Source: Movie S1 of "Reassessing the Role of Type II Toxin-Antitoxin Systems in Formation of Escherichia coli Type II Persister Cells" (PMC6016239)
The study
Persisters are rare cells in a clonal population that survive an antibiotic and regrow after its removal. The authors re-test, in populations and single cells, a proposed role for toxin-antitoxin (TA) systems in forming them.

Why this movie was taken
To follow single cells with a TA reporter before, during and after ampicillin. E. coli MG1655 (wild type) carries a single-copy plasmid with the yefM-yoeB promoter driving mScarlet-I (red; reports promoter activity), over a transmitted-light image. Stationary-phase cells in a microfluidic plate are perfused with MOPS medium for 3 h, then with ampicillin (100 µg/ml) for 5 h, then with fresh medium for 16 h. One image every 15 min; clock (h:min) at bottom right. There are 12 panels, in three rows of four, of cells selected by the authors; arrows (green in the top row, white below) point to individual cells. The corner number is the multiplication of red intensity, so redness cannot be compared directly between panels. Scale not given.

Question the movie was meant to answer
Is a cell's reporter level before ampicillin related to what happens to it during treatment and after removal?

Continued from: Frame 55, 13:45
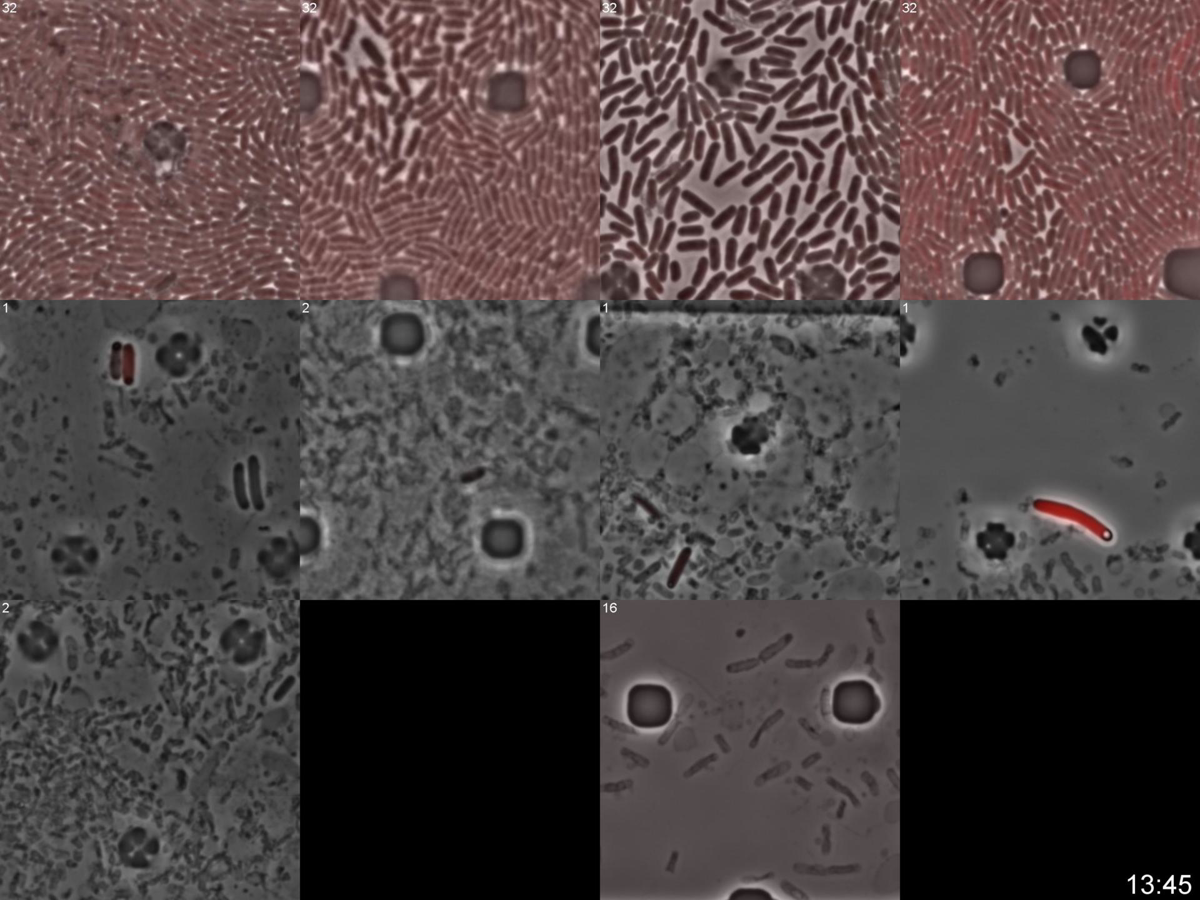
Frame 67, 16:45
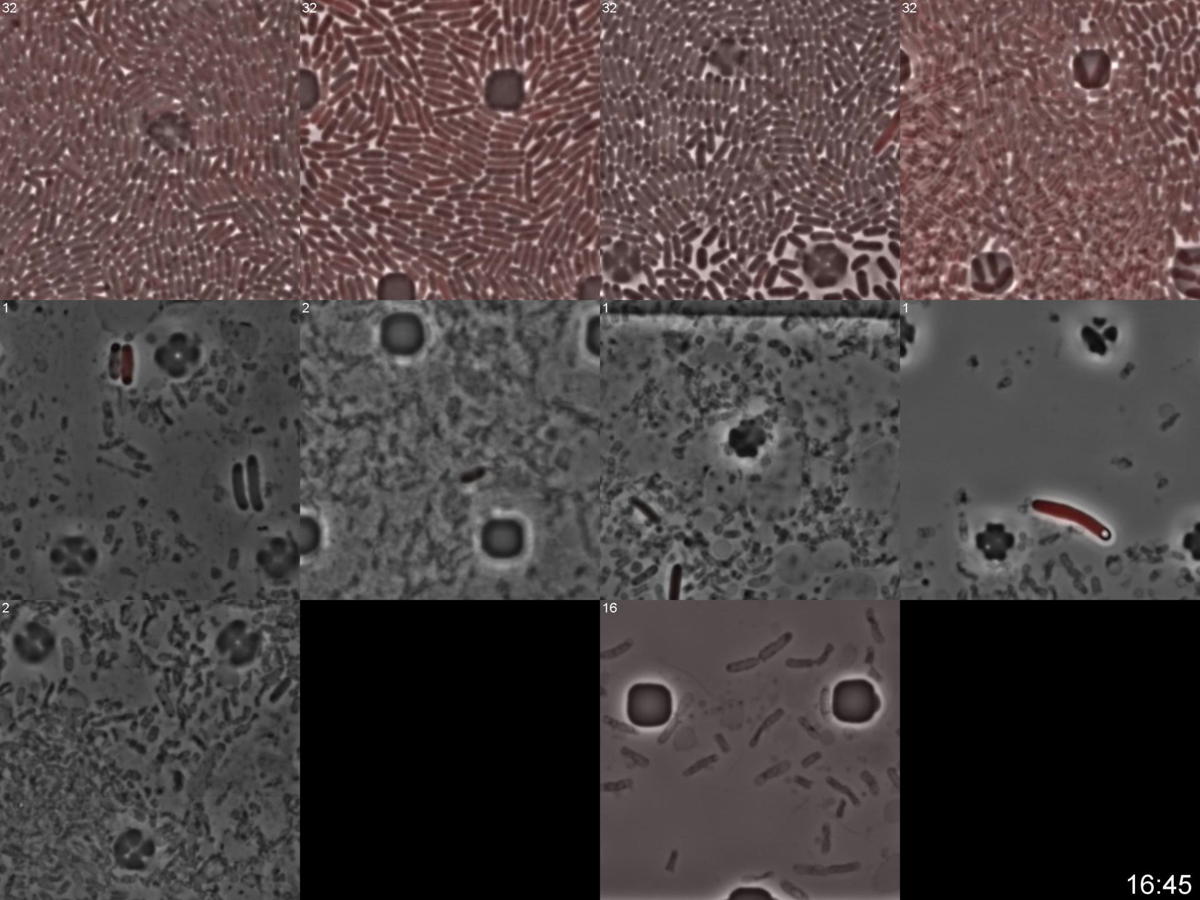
The persisters' descendants keep dividing until space limits them. In the third top-row panel, the packed front closes in from the top and sides, leaving loosely spaced rods only around the lower pillars by 16:45. In the last, rods appear to stack and squeeze beneath the pillars. Its reporter haze peaks near 14:45 and then falls, which fits changing layers and focus better than sustained yefM-yoeB induction. One rod at the third panel's right edge behaves differently: it becomes clearly brighter than its neighbours between 13:45 and 14:30 while in view, then lengthens to more than twice a neighbour's length without dividing. It has probably raised promoter activity and lost or delayed division, though at 32-fold its expression is still modest.

The reporter-carrying middle-row cells still show no growth almost nine hours after removal. The fourth-panel cell clearly dims further at almost unchanged length, so mScarlet-I is being lost or bleached without dilution. In the third panel, the upper rod has lost visible reporter, while the lower one dims and is turned and displaced without elongating, probably by flow. Their fading continues without waking, making death more likely, though long dormancy remains possible. The remaining bottom-row panels show no regrowth.

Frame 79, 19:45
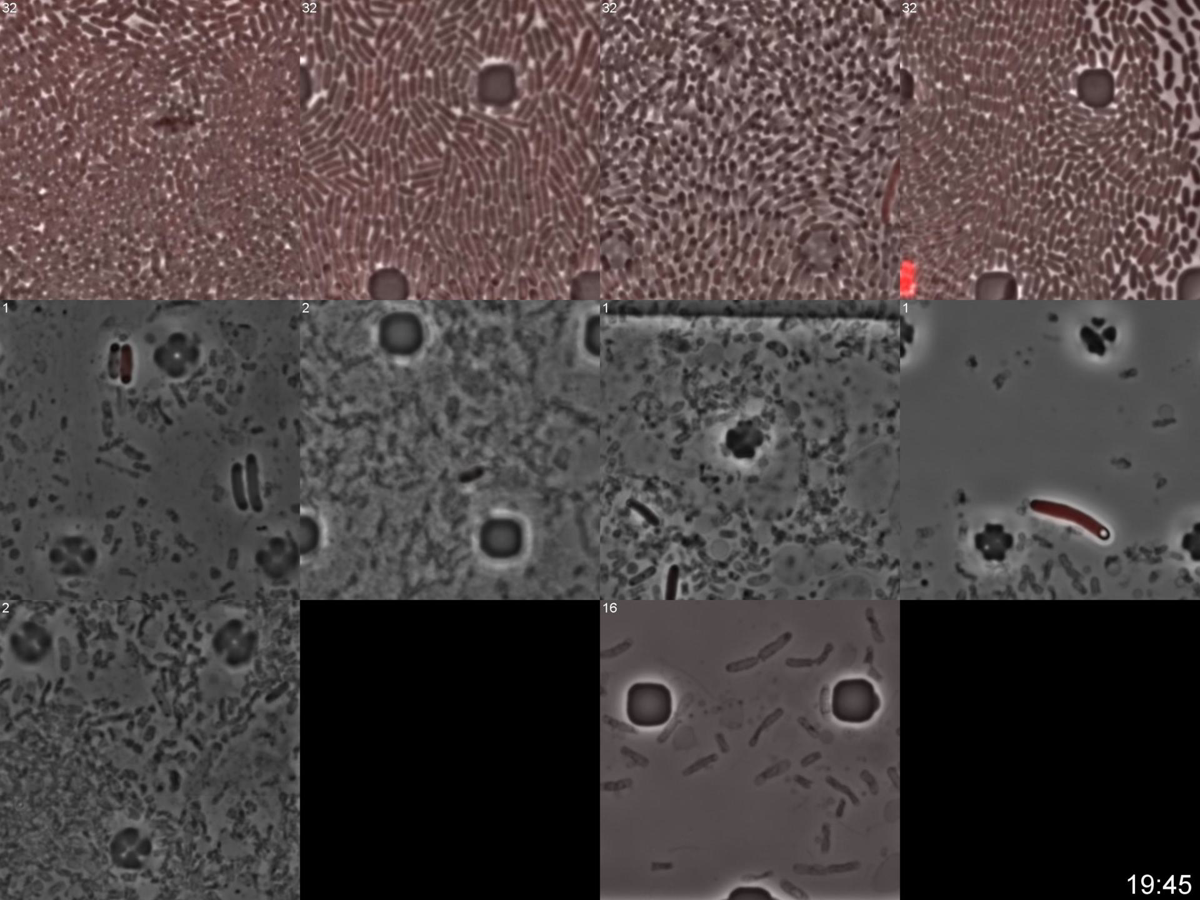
The persisters' descendants remain crowded, but the packing keeps shifting, so their chambers are not sealed, static end points. In the third top-row panel, cells close the space around the lower pillars by about 18:15. In the last, the stacked mass gives way to a flatter layer and a looser zone opens on one side from 17:15, then partly refills. Pressure was probably relieved as cells were pushed or washed out. Rods in the first and third panels look shorter by 19:45; in the third many now appear end-on, so tilting explains much of this, though division as nutrients run low in the crowd may add to it.

High reporter reappears only in rare cells. A very bright cell or small group comes into view at the last panel's edge at 17:15 and stays put without obvious expansion while neighbours shift; its ancestry is unseen. The third panel's brighter rod, about three times as long as its neighbours, stays undivided and no longer lengthens clearly, which supports a division block in this one cell.

The reporter-carrying middle-row cells still do not grow nearly 12 hours after removal. The third-panel lower rod is now almost without reporter and the right cell of the first-panel pair keeps fading, favouring slow loss or bleaching over waking.

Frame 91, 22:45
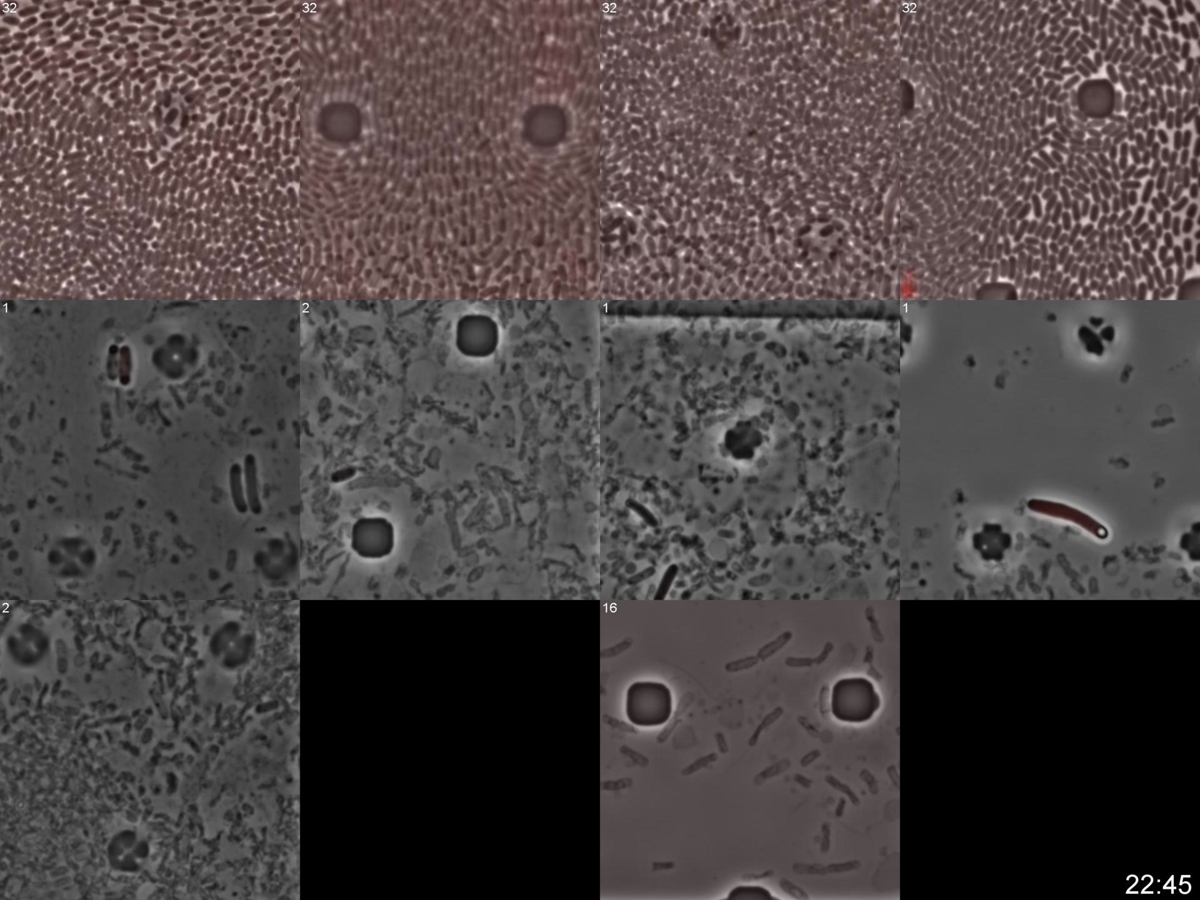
The persisters' descendants now live as crowded, short-celled populations that still rearrange. In the first top-row panel, a looser layer of flat-lying rods spreads from about 20:45 and replaces the tightly packed profiles. In the last, cells refill the looser zone and shorten. Division is probably outpacing elongation as crowding limits nutrients, as in cells approaching stationary phase. The second panel's rods also look shorter, but its field jumps at 22:30, so part of that is a different region. Reporter stays low, with patchy haze that layering could explain. The bright group at the last panel's edge dims to about half without founding a colony; it also drifts partly out of the field, so its shrinking area is not a loss of cells.

The reporter-carrying middle-row cells still do not grow, nearly 15 hours after removal. The right cell of the first-panel pair has almost lost its reporter and looks mottled, following its partner's deterioration more slowly. The second-panel rod keeps its length and its place beside the pillar, so its apparent jump is only the field shifting. The fourth-panel cell retains some reporter but stays inert. In the first bottom-row panel, ghosts crowd together more densely, but nothing there regrows.

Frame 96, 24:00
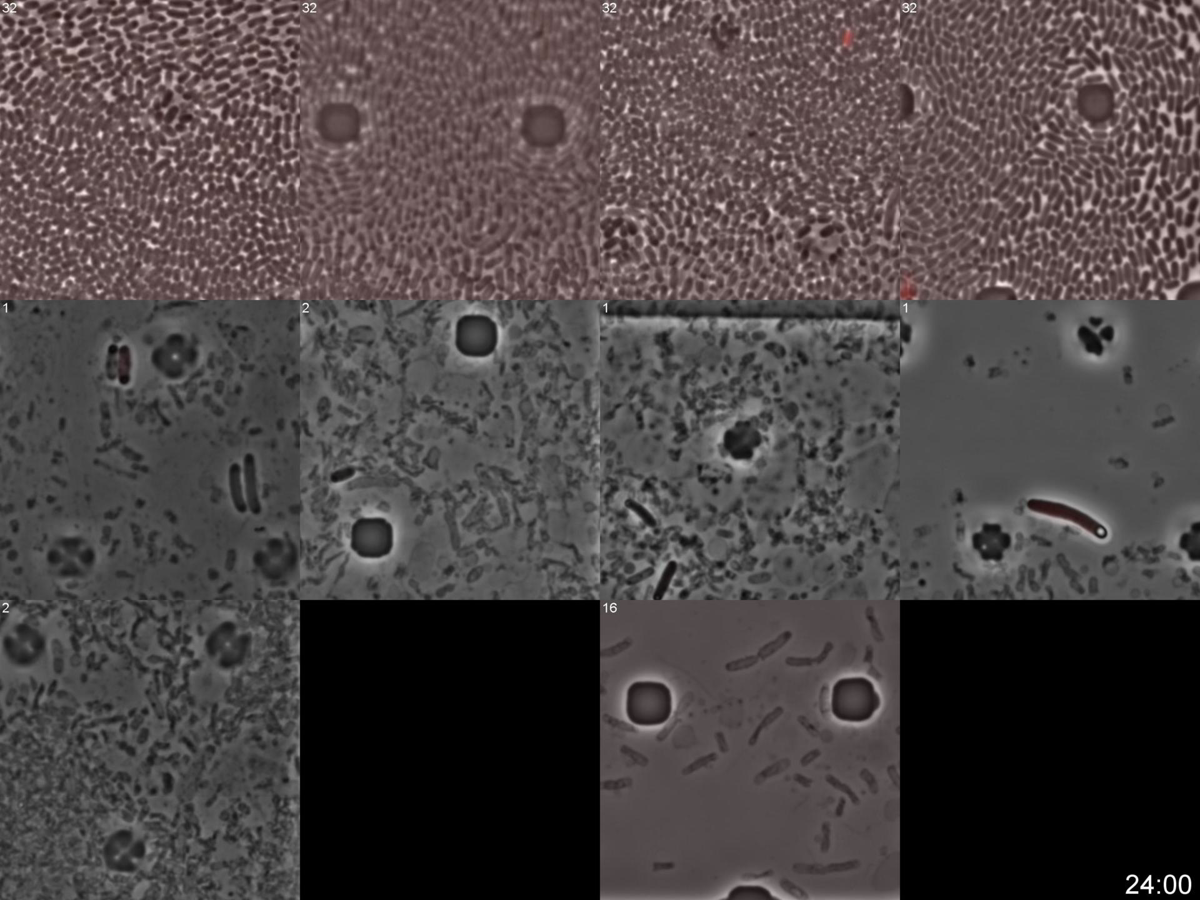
The persisters' descendants end the movie as dense populations of short rods, still shifting but with little room for net expansion. In the first top-row panel, the larger flat-lying rods give way to slightly shorter, more tightly packed ones, which fits division outpacing elongation as crowding limits growth. The reporter haze in the first and second panels fades together within about 30 minutes, too fast for dilution in such crowded cells, so a shared imaging change or shifting layers is the likelier cause. One cell inside the third panel brightens steadily in place from about 23:15, which suggests that it has switched on the promoter, though rising from another layer would look similar. The last panel's bright group persists at the edge, dimmer, without expanding.

The reporter-carrying middle-row cells have not grown 16 hours after removal. Of their two reporter-negative neighbours, one has lengthened by about 30% since removal, mostly before 13:30, but neither has divided. Among these selected cells, then, proliferation came from low-reporter, slow-growing cells, while high yefM-yoeB activity preceded lysis or lasting failure to divide. High promoter activity did not mark persisters here, though this neither gives frequencies nor measures free YoeB.

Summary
*E. coli* carrying the yefM-yoeB promoter reporter left stationary phase unevenly in fresh medium. By 03:15 most cells had elongated and divided, a few had raised mScarlet-I strongly, some as they divided, and the arrowed top-row cells had grown and divided little. Ampicillin blocks peptidoglycan cross-linking. It lysed most cells between about 03:30 and 05:30, leaving ghosts and swollen spheres, and by 05:15 it had also lysed all bright bottom-row cells. The cells that escaped lysis had two fates. Low-reporter top-row cells lengthened only about two-fold in the first three hours of drug, then became filaments, two of them already speeding up before removal at about 08:00. They resumed septation (09:15), then cut themselves into rods that founded colonies (12:15). Their descendants filled most of the chambers from about 13:30 and became shorter in the later crowd. Middle-row cells, mostly bright before the drug, stayed phase-dark but had not divided by 24:00, and their reporter faded. Persistence here therefore required renewed growth and division; escaping lysis was not enough.

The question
The movie answers this partly. Before ampicillin (03:15), the arrowed cells already differed in reporter. Bright bottom-row cells lysed (by 05:15), bright middle-row cells stayed intact without regrowing (09:15 to 24:00), and low-reporter top-row cells regrew (12:15, 13:30). High promoter activity was thus neither necessary nor sufficient for persistence in these cells, and it did not predict lysis versus integrity. Slow growth before and early in the drug was the more visible common trait of the founders. Most dim neighbours also lysed, so low reporter did not ensure survival. Because the authors chose the cells, the movie gives no frequencies and cannot establish a correlation. The reporter also does not measure free YoeB, and two bottom-row recordings ended at 13:30.

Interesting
1. The founders grew slowly at first, filamented late in ampicillin or after it, and divided in a burst. Slow wall synthesis may have limited early damage without full dormancy; in other work, growing ampicillin persisters in minimal medium also divided more slowly beforehand than cells that died (PMC12074638). The sequence is clear in these few cells, the mechanism uncertain. Fluorescent D-amino acids and FtsZ and nucleoid markers would show where wall is made and whether chromosomes accumulate.

2. In the last top-row panel, the middle of a filament lysed between 09:00 and 09:15 while its ends stayed dark, and the lower one founded a colony. The middle spanned the unfinished division site of two sisters. Completed newer septa may protect compartments from delayed wall failure. I am fairly confident of the event, but it is one filament. Membrane dye and photobleaching of a cytoplasmic protein would test for sealing.

3. Intact cells lost reporter in two ways. Most faded smoothly over hours, which bleaching or slow leakage could explain, but the left cell of the first-panel pair emptied abruptly between 12:00 and 12:30, with a spot of reporter beside it, after fading in step with its partner. A phase-dark cell can thus fail hours after the drug is gone. Meanwhile one reporter-negative neighbour lengthened by about 30% after removal without dividing, so some non-dividing cells may still be alive. Propidium iodide, a membrane-potential dye and varied exposure would separate these, and longer recovery would test for deep dormancy.

